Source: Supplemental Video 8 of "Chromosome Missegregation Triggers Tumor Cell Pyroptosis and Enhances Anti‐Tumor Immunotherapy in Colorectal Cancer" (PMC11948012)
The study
The authors work with human colorectal cancer cell lines and mouse tumours. They change the levels of the transcription factor YY2 and of the mitotic checkpoint protein BUB1B, and examine cell division, cell fate and the immune response.

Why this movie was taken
It shows HCT116 human colorectal cancer cells transfected to overexpress BUB1B; Video 7 is the matching empty-vector control (pcCon). Nuclei were stained live with Hoechst 33342, a DNA dye; the signal is displayed in green, presumably a display colour. Single panel, inverted widefield fluorescence microscope, 37 °C, 5% CO2, one image every 5 min. The printed clock runs from 00:00 to 01:05, read as hours:minutes, which fits 14 frames at 5 min. Playback is one frame per 200 ms. No scale bar is visible and the scale is not stated. The genotype is not printed in the frames; it comes from the caption number and the supplement's list.

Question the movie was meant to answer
How does the DNA of a BUB1B-overexpressing cell look and change over time around division, and how long does mitosis take?

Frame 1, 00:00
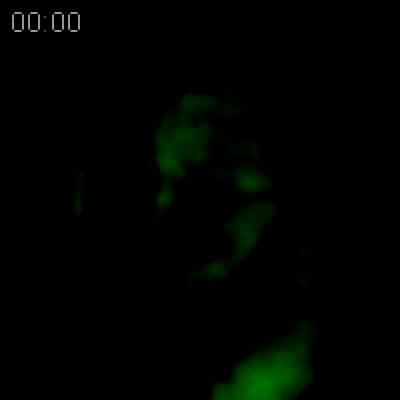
These are HCT116 colorectal cancer cells, a near-diploid line, transfected to overexpress BUB1B. The gene encodes BubR1, which joins Bub3, Mad2 and Cdc20 in the mitotic checkpoint complex. While any kinetochore lacks microtubules, this complex restrains the APC/C, so securin and cyclin B persist and sister chromatids stay joined. BubR1 also brings PP2A-B56 to kinetochores, helping to stabilise their attachments. Extra BubR1 might therefore lengthen mitosis, alter segregation accuracy, or both; the matching control is needed to tell. Hoechst reports only DNA, so chromosome shape must stand in for the unseen spindle, kinetochores and membrane.

At the start, the central cell's DNA has not gathered into a metaphase plate or two daughter sets. Its chromatin forms a large irregular mass and several smaller patches, arranged roughly in an arc around a DNA-poor interior, all much dimmer than the neighbouring nucleus at the edge of view. This could be a nucleus entering prophase, with condensing chromatin near its envelope, or scattered prometaphase chromosomes. An interphase nucleus whose fainter DNA falls below the display threshold, or an already fragmented nucleus, would look similar. I cannot yet say that all the patches belong to one cell, so mitotic entry cannot be timed from here; whether they converge will be informative.

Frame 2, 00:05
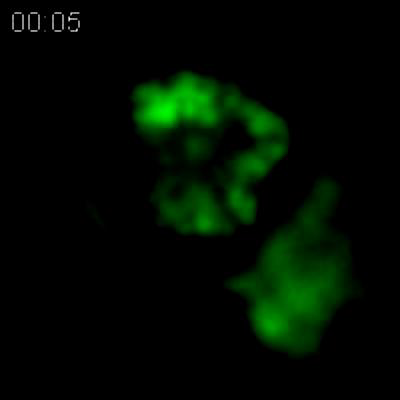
The central cell's chromatin now looks thicker and more connected, as expected if it is condensing on the way into prometaphase. The scattered patches have been replaced by a lobed, nearly continuous arc that curves from a dense cap around a DNA-poor interior, with a fainter clump nearly closing the ring. This makes a single cell the likelier owner of most of the patches. In other human cells, early prometaphase chromosomes often form a ring around the growing spindle; that may be happening here, though prophase chromatin lining the envelope, or an already misshapen nucleus, could look alike.

The central DNA has gone from much dimmer than the neighbour's to brighter, while the neighbour's brightness changed little, so a uniform exposure change cannot explain it. Compaction would concentrate Hoechst, but rounding into focus could also contribute. No metaphase plate has formed, and chromatin is not separating into daughter sets. Unattached kinetochores would be keeping the checkpoint active, but one interval cannot show a BUB1B effect.

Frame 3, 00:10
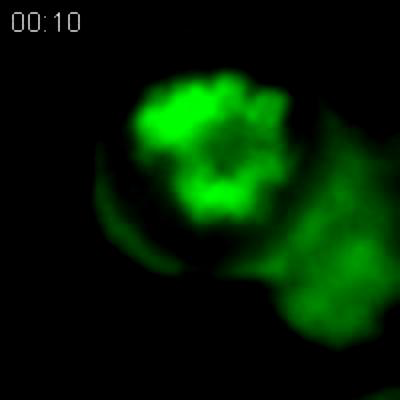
The central cell appears to have progressed into prometaphase, its chromosomes gathering into a closed, knobbly ring. The faint lower clump is now dense and joined to the arc on both sides, strengthening the view that the patches belonged to one cell. In other human cells such a ring forms as chromosomes spread around the early spindle, before becoming bioriented. The DNA-poor centre may therefore be where spindle microtubules lie, though a plate seen end-on could look similar. Its faint signal could be chromatin above or below focus. The uneven ring and bulky mass on one side suggest incomplete congression, and no daughter sets have separated. The neighbouring nucleus also brightened about 1.5-fold in this interval, so a focus or display change accounts for some of the ring's filling-in, which cannot all be read as compaction.

A thin DNA-stained crescent and the larger neighbouring nucleus curve around a dark zone enclosing the ring. A faint sliver lay on that side from 00:00, so the crescent has probably become easier to see rather than newly formed. It is probably another nucleus indented by this cell as it rounds up, with the dark zone its cytoplasm; Hoechst cannot show the cell border. Any checkpoint delay remains untestable this early.

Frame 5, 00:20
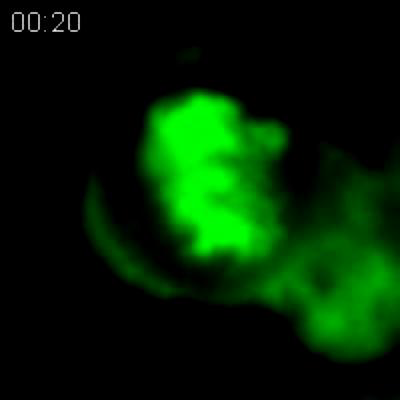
The chromosomes are congressing: over ten minutes the ring has collapsed into a thick, elongated band, probably a metaphase plate beginning to form and seen roughly side-on. The DNA-poor centre first broke into smaller gaps as chromatin crossed it, then largely filled along one side. Kinetochore motors such as CENP-E and the growing attachment of sister kinetochores to opposite poles probably drive this, though the spindle turning relative to our view could also make a ring look like a bar.

Alignment is incomplete. A knob of chromatin, present on the ring's edge since 00:10, now projects clearly from the band, and dimmer chromatin flanks the same side. These are probably chromosomes not yet bioriented; even a few unattached kinetochores would sustain the checkpoint and BubR1's restraint of the APC/C. No daughter sets have separated.

The crescent now joins the neighbouring nucleus by a faint bridge, so it may be a thin extension of that nucleus rather than a separate one, as I suggested earlier, though overlap could mimic continuity.

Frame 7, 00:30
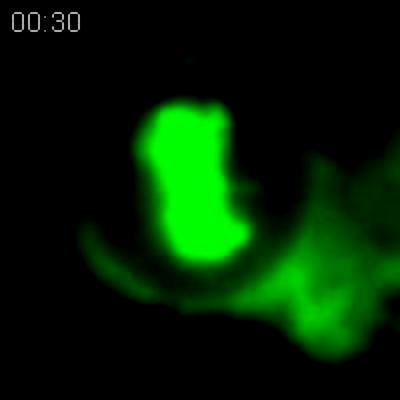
The cell has largely completed congression and now holds its chromosomes in a compact metaphase plate, seen nearly side-on. Most of this happened in the first five minutes: by 00:25 the projecting knob and the dim flanking chromatin had mostly been drawn into a dense bar, leaving only small bumps. This makes true congression more likely than a mere turn of the ring. Opposing pulls on bioriented sister kinetochores, plus chromokinesin forces on the arms, probably hold the plate.

At 00:30 the plate persists unsplit, with small bulges at both ends and a faint nub along the same side. These could be protruding arms or late-aligning chromosomes; any unattached kinetochore would keep BubR1's complex restraining the APC/C. Saturated signal could hide a narrow gap between sisters.

The neighbouring nucleus now follows the DNA-poor zone in a smoother curve, and its bridge to the crescent is brighter, supporting one nucleus moulded around a rounded mitotic cell. About 15 minutes from ring to plate suggests no obvious alignment block, but only the control can show a delay.

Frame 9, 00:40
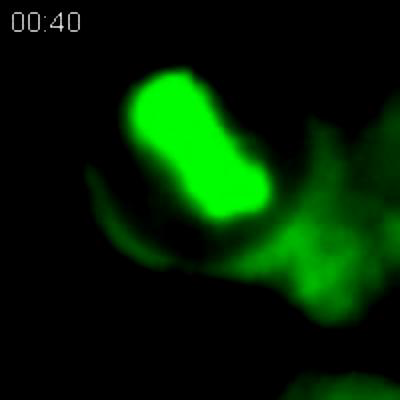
The cell remains in metaphase while its plate turns, probably because the spindle is rotating inside the rounded cell. The plate tilts about 25° further over ten minutes, roughly 10° in the first interval and 15° in the second and in the same direction, while the neighbouring nucleus keeps its orientation. In other human cells, cortical dynein recruited by LGN and NuMA turns the spindle by pulling on astral microtubules; rotation of the whole cell would look the same here.

By 00:35 the small bulge at one end and the faint side nub had merged into the bar, consistent with late congression. The bulge at the other end became broader and persists, either protruding arms or a chromosome still settling. The plate has stayed unsplit for about 15 minutes since 00:25, so cohesion presumably holds and APC/C activity has not yet triggered anaphase. That wait is not itself evidence of a BUB1B delay.

The crescent's bridge has faded again, so its brightening was weak support for a single moulded nucleus.

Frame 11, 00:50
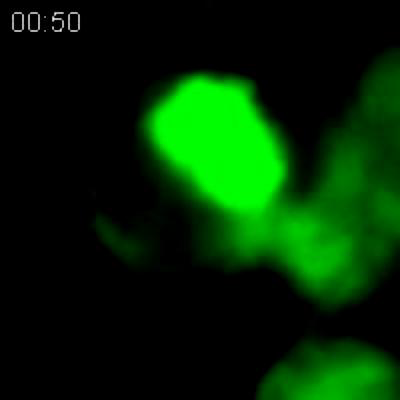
The cell may be nearing anaphase: its chromosome mass has broadened across the plate axis by roughly 40–50% and shortened along it by about a tenth. The broadening was shared between the two intervals; at 00:45 the plate's middle was already about a quarter thicker, and its end bulge had largely flattened into the bar. One end is now squared off with two corners, but no definite notch lies between them. Sister sets starting to part inside the mass would widen it like this; if so, the checkpoint has been satisfied, APC/C-Cdc20 has destroyed securin, and separase has cut cohesin. A plate tilting toward face-on would also broaden, however, and the saturated signal could hide a gap, so I cannot yet call separation. The earlier turning has largely stopped. If anaphase is beginning, metaphase lasted about 20–25 minutes from the compact plate at 00:25.

The neighbour's thin extension was continuous at 00:45, favouring one moulded nucleus, but has since mostly faded, and a dim lobe now abuts the chromosomes. Movement of that nucleus or a focus change could explain this.

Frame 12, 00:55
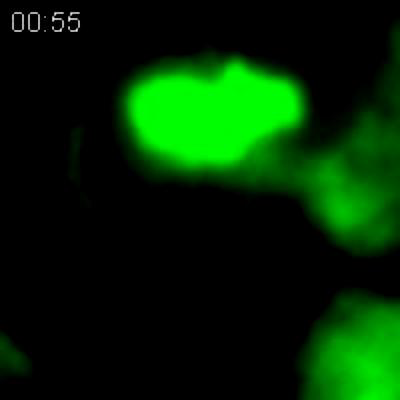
The cell is probably in early anaphase, with its sister chromatids beginning to move apart. A clear indentation has appeared on one side of the broadened mass and a shallower one on the opposite side, leaving two unequal lobes still joined by saturated chromatin. A line between the indentations runs along the former plate, so the lobes are parting about perpendicular to it, as opposite spindle poles would pull them. This strengthens the anaphase reading over simple plate tilt, and implies that APC/C-Cdc20 has released separase to cut cohesin. Shortening kinetochore fibres and spindle elongation would then drive the sets apart.

No clear gap is visible, so lagging chromatin, overlap and saturation cannot be separated, and a rotating, misshapen plate remains possible. The unequal lobes do not yet show missegregation, because viewing angle could produce them. Both neighbouring nuclei shifted together, so part of the displacement is field drift. If anaphase has begun, the wait from compact plate was about 25–30 minutes.

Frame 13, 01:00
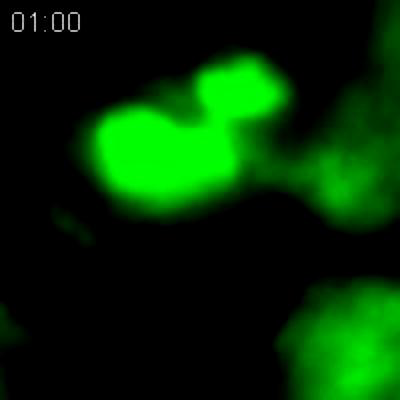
The cell is now in anaphase: its chromatin has resolved into two masses, settling the earlier doubt between separation and a tilting plate. The larger mass moved away from its partner, against the shared drift of the neighbouring nuclei, while the smaller moved roughly with that drift. Spindle pulling on kinetochores and spindle elongation probably drive this, with sister cohesion largely lost.

Separation is uneven. The gap is open on one side, but a thick saturated neck still joins the masses on the other, and dim signal spans the cleft. The neck could be lagging chromosomes, a chromatin bridge, or trailing arms blurred together by widefield overlap. The larger mass is nearly as long as the former plate and the smaller about half that, so the larger covers nearly three times the area. This raises the possibility of unequal segregation, but a smaller set seen obliquely or end-on, or saturation, could exaggerate it.

From closed ring to visible parting took about 45–50 minutes; a BUB1B effect on timing or accuracy cannot be judged without the control.

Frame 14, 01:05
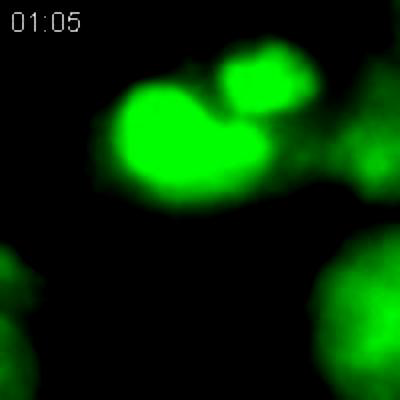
The sister sets have nearly disconnected: the thick saturated neck that joined them at 01:00 has narrowed to a thin contact that is dimmer than the sets but still bright. Lagging arms withdrawing into their sets would explain this, perhaps into the larger mass, whose end is now rounded there. A lasting thick bridge is less likely, but the contact could be a thin remaining thread or simply blur from two bright masses lying close together, and a slight tilt or focus change could also narrow the neck.

The sets did not move measurably farther apart. Both followed about half of the field drift shared by the neighbouring nuclei, so most poleward motion may have ended, or some may lie along our line of sight. The larger mass still covers about three times the area. Unequal segregation remains possible, but saturated signal cannot measure DNA content.

The movie ends before the chromatin clearly decondenses, so mitotic exit is unseen. Ring to visible anaphase took about 45–50 minutes; one cell without its control cannot show a BUB1B effect.

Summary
An HCT116 cell, transfected to overexpress BUB1B, gathered its chromosomes, aligned them and separated them into two sets. Its patchy DNA at 00:00 became a thick arc by 00:05 and a closed ring at 00:10, probably prometaphase chromosomes around the young spindle; a crescent-shaped rosette is typical of early prometaphase in HeLa cells (PMC5832872). By 00:20 the ring had collapsed into a band with a knob outside it, and by 00:25 congression had produced a compact plate. The plate stayed unsplit until at least 00:45, turning between 00:30 and 00:40. It was already thickening at 00:45, broader and shorter at 00:50, indented at 00:55, parted into two masses joined by a thick neck at 01:00, and had only a narrow contact left at 01:05.

From other work, unattached kinetochores build BubR1-containing complexes that restrain APC/C-Cdc20. Once attachments silence this signal, securin is destroyed and separase cuts cohesin. Anaphase shows that this cell eventually passed that step, but Hoechst shows only the DNA, so spindle, kinetochores and checkpoint activity are inferred.

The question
The movie answers this partly. The DNA's appearance is fairly clear: ring (00:10), band (00:20), plate (00:25–00:45), probable early anaphase (00:50–00:55) and two masses (01:00–01:05). Whether segregation was accurate is not.

Ring to visible parting took about 45–50 minutes, and compact plate to probable anaphase onset about 25–30, each uncertain by at least one 5-minute interval. Total mitosis cannot be measured, because neither envelope breakdown nor mitotic exit is seen; if the ring was prometaphase, it lasted at least 55 minutes.

The matching pcCon cell (Video 7) shows a band at 00:10, a compact plate at 00:20 and two masses at 00:50. Plate to two masses thus took about 30 minutes in control and 35 here, and band to two masses about 40 in both, so no clear delay shows at this sampling. The arc and ring stages add time here that the control passed within one interval. One cell of each cannot establish a BUB1B effect. In an earlier study, control HCT116 cells averaged 51–54 minutes from envelope breakdown to anaphase, and 80.5 with extra BUB3 (PMC11234461); full-length BubR1 overexpression did not change that time in mouse fibroblasts (PMC4987139). Strong blue light prolongs mitosis in other human cells (PMC10620154), so exciting Hoechst might too.

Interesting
1. The larger sister mass covers about three times the area of the smaller at 01:00–01:05, and a thick neck preceded their near-disconnection. This could mean missegregation or lagging chromatin. Confidence is low, because viewing angle and saturation could produce both: sisters in the pcCon cell of Video 7 differ only about 1.3-fold, but other control cells (Videos 9 and 11) also end with visibly unequal, still touching masses. Unsaturated confocal stacks with H2B and centromere markers, followed by daughter chromosome counts, would test it.

2. The plate turned about 25° during 00:30–00:40 while the neighbouring nucleus kept its orientation, suggesting spindle rotation before anaphase. I am fairly sure of the turn but not its cause; whole-cell rotation would look the same. Imaging tubulin and the cell cortex, with LGN or dynein inhibited, would separate these.

3. A thin DNA-stained crescent and the neighbouring nucleus curved around the dividing cell, and the crescent had nearly vanished by 00:55, though a faint sliver remained at 01:00. Mitotic rounding may deform a neighbour's nucleus, which may relax or shift as the cell divides; the pcCon cell of Video 7 also has a neighbour curved around it. Confidence is moderate for the curvature and low for the cause, given drift and focus. Membrane and lamin markers, with rounding blocked, would test it.

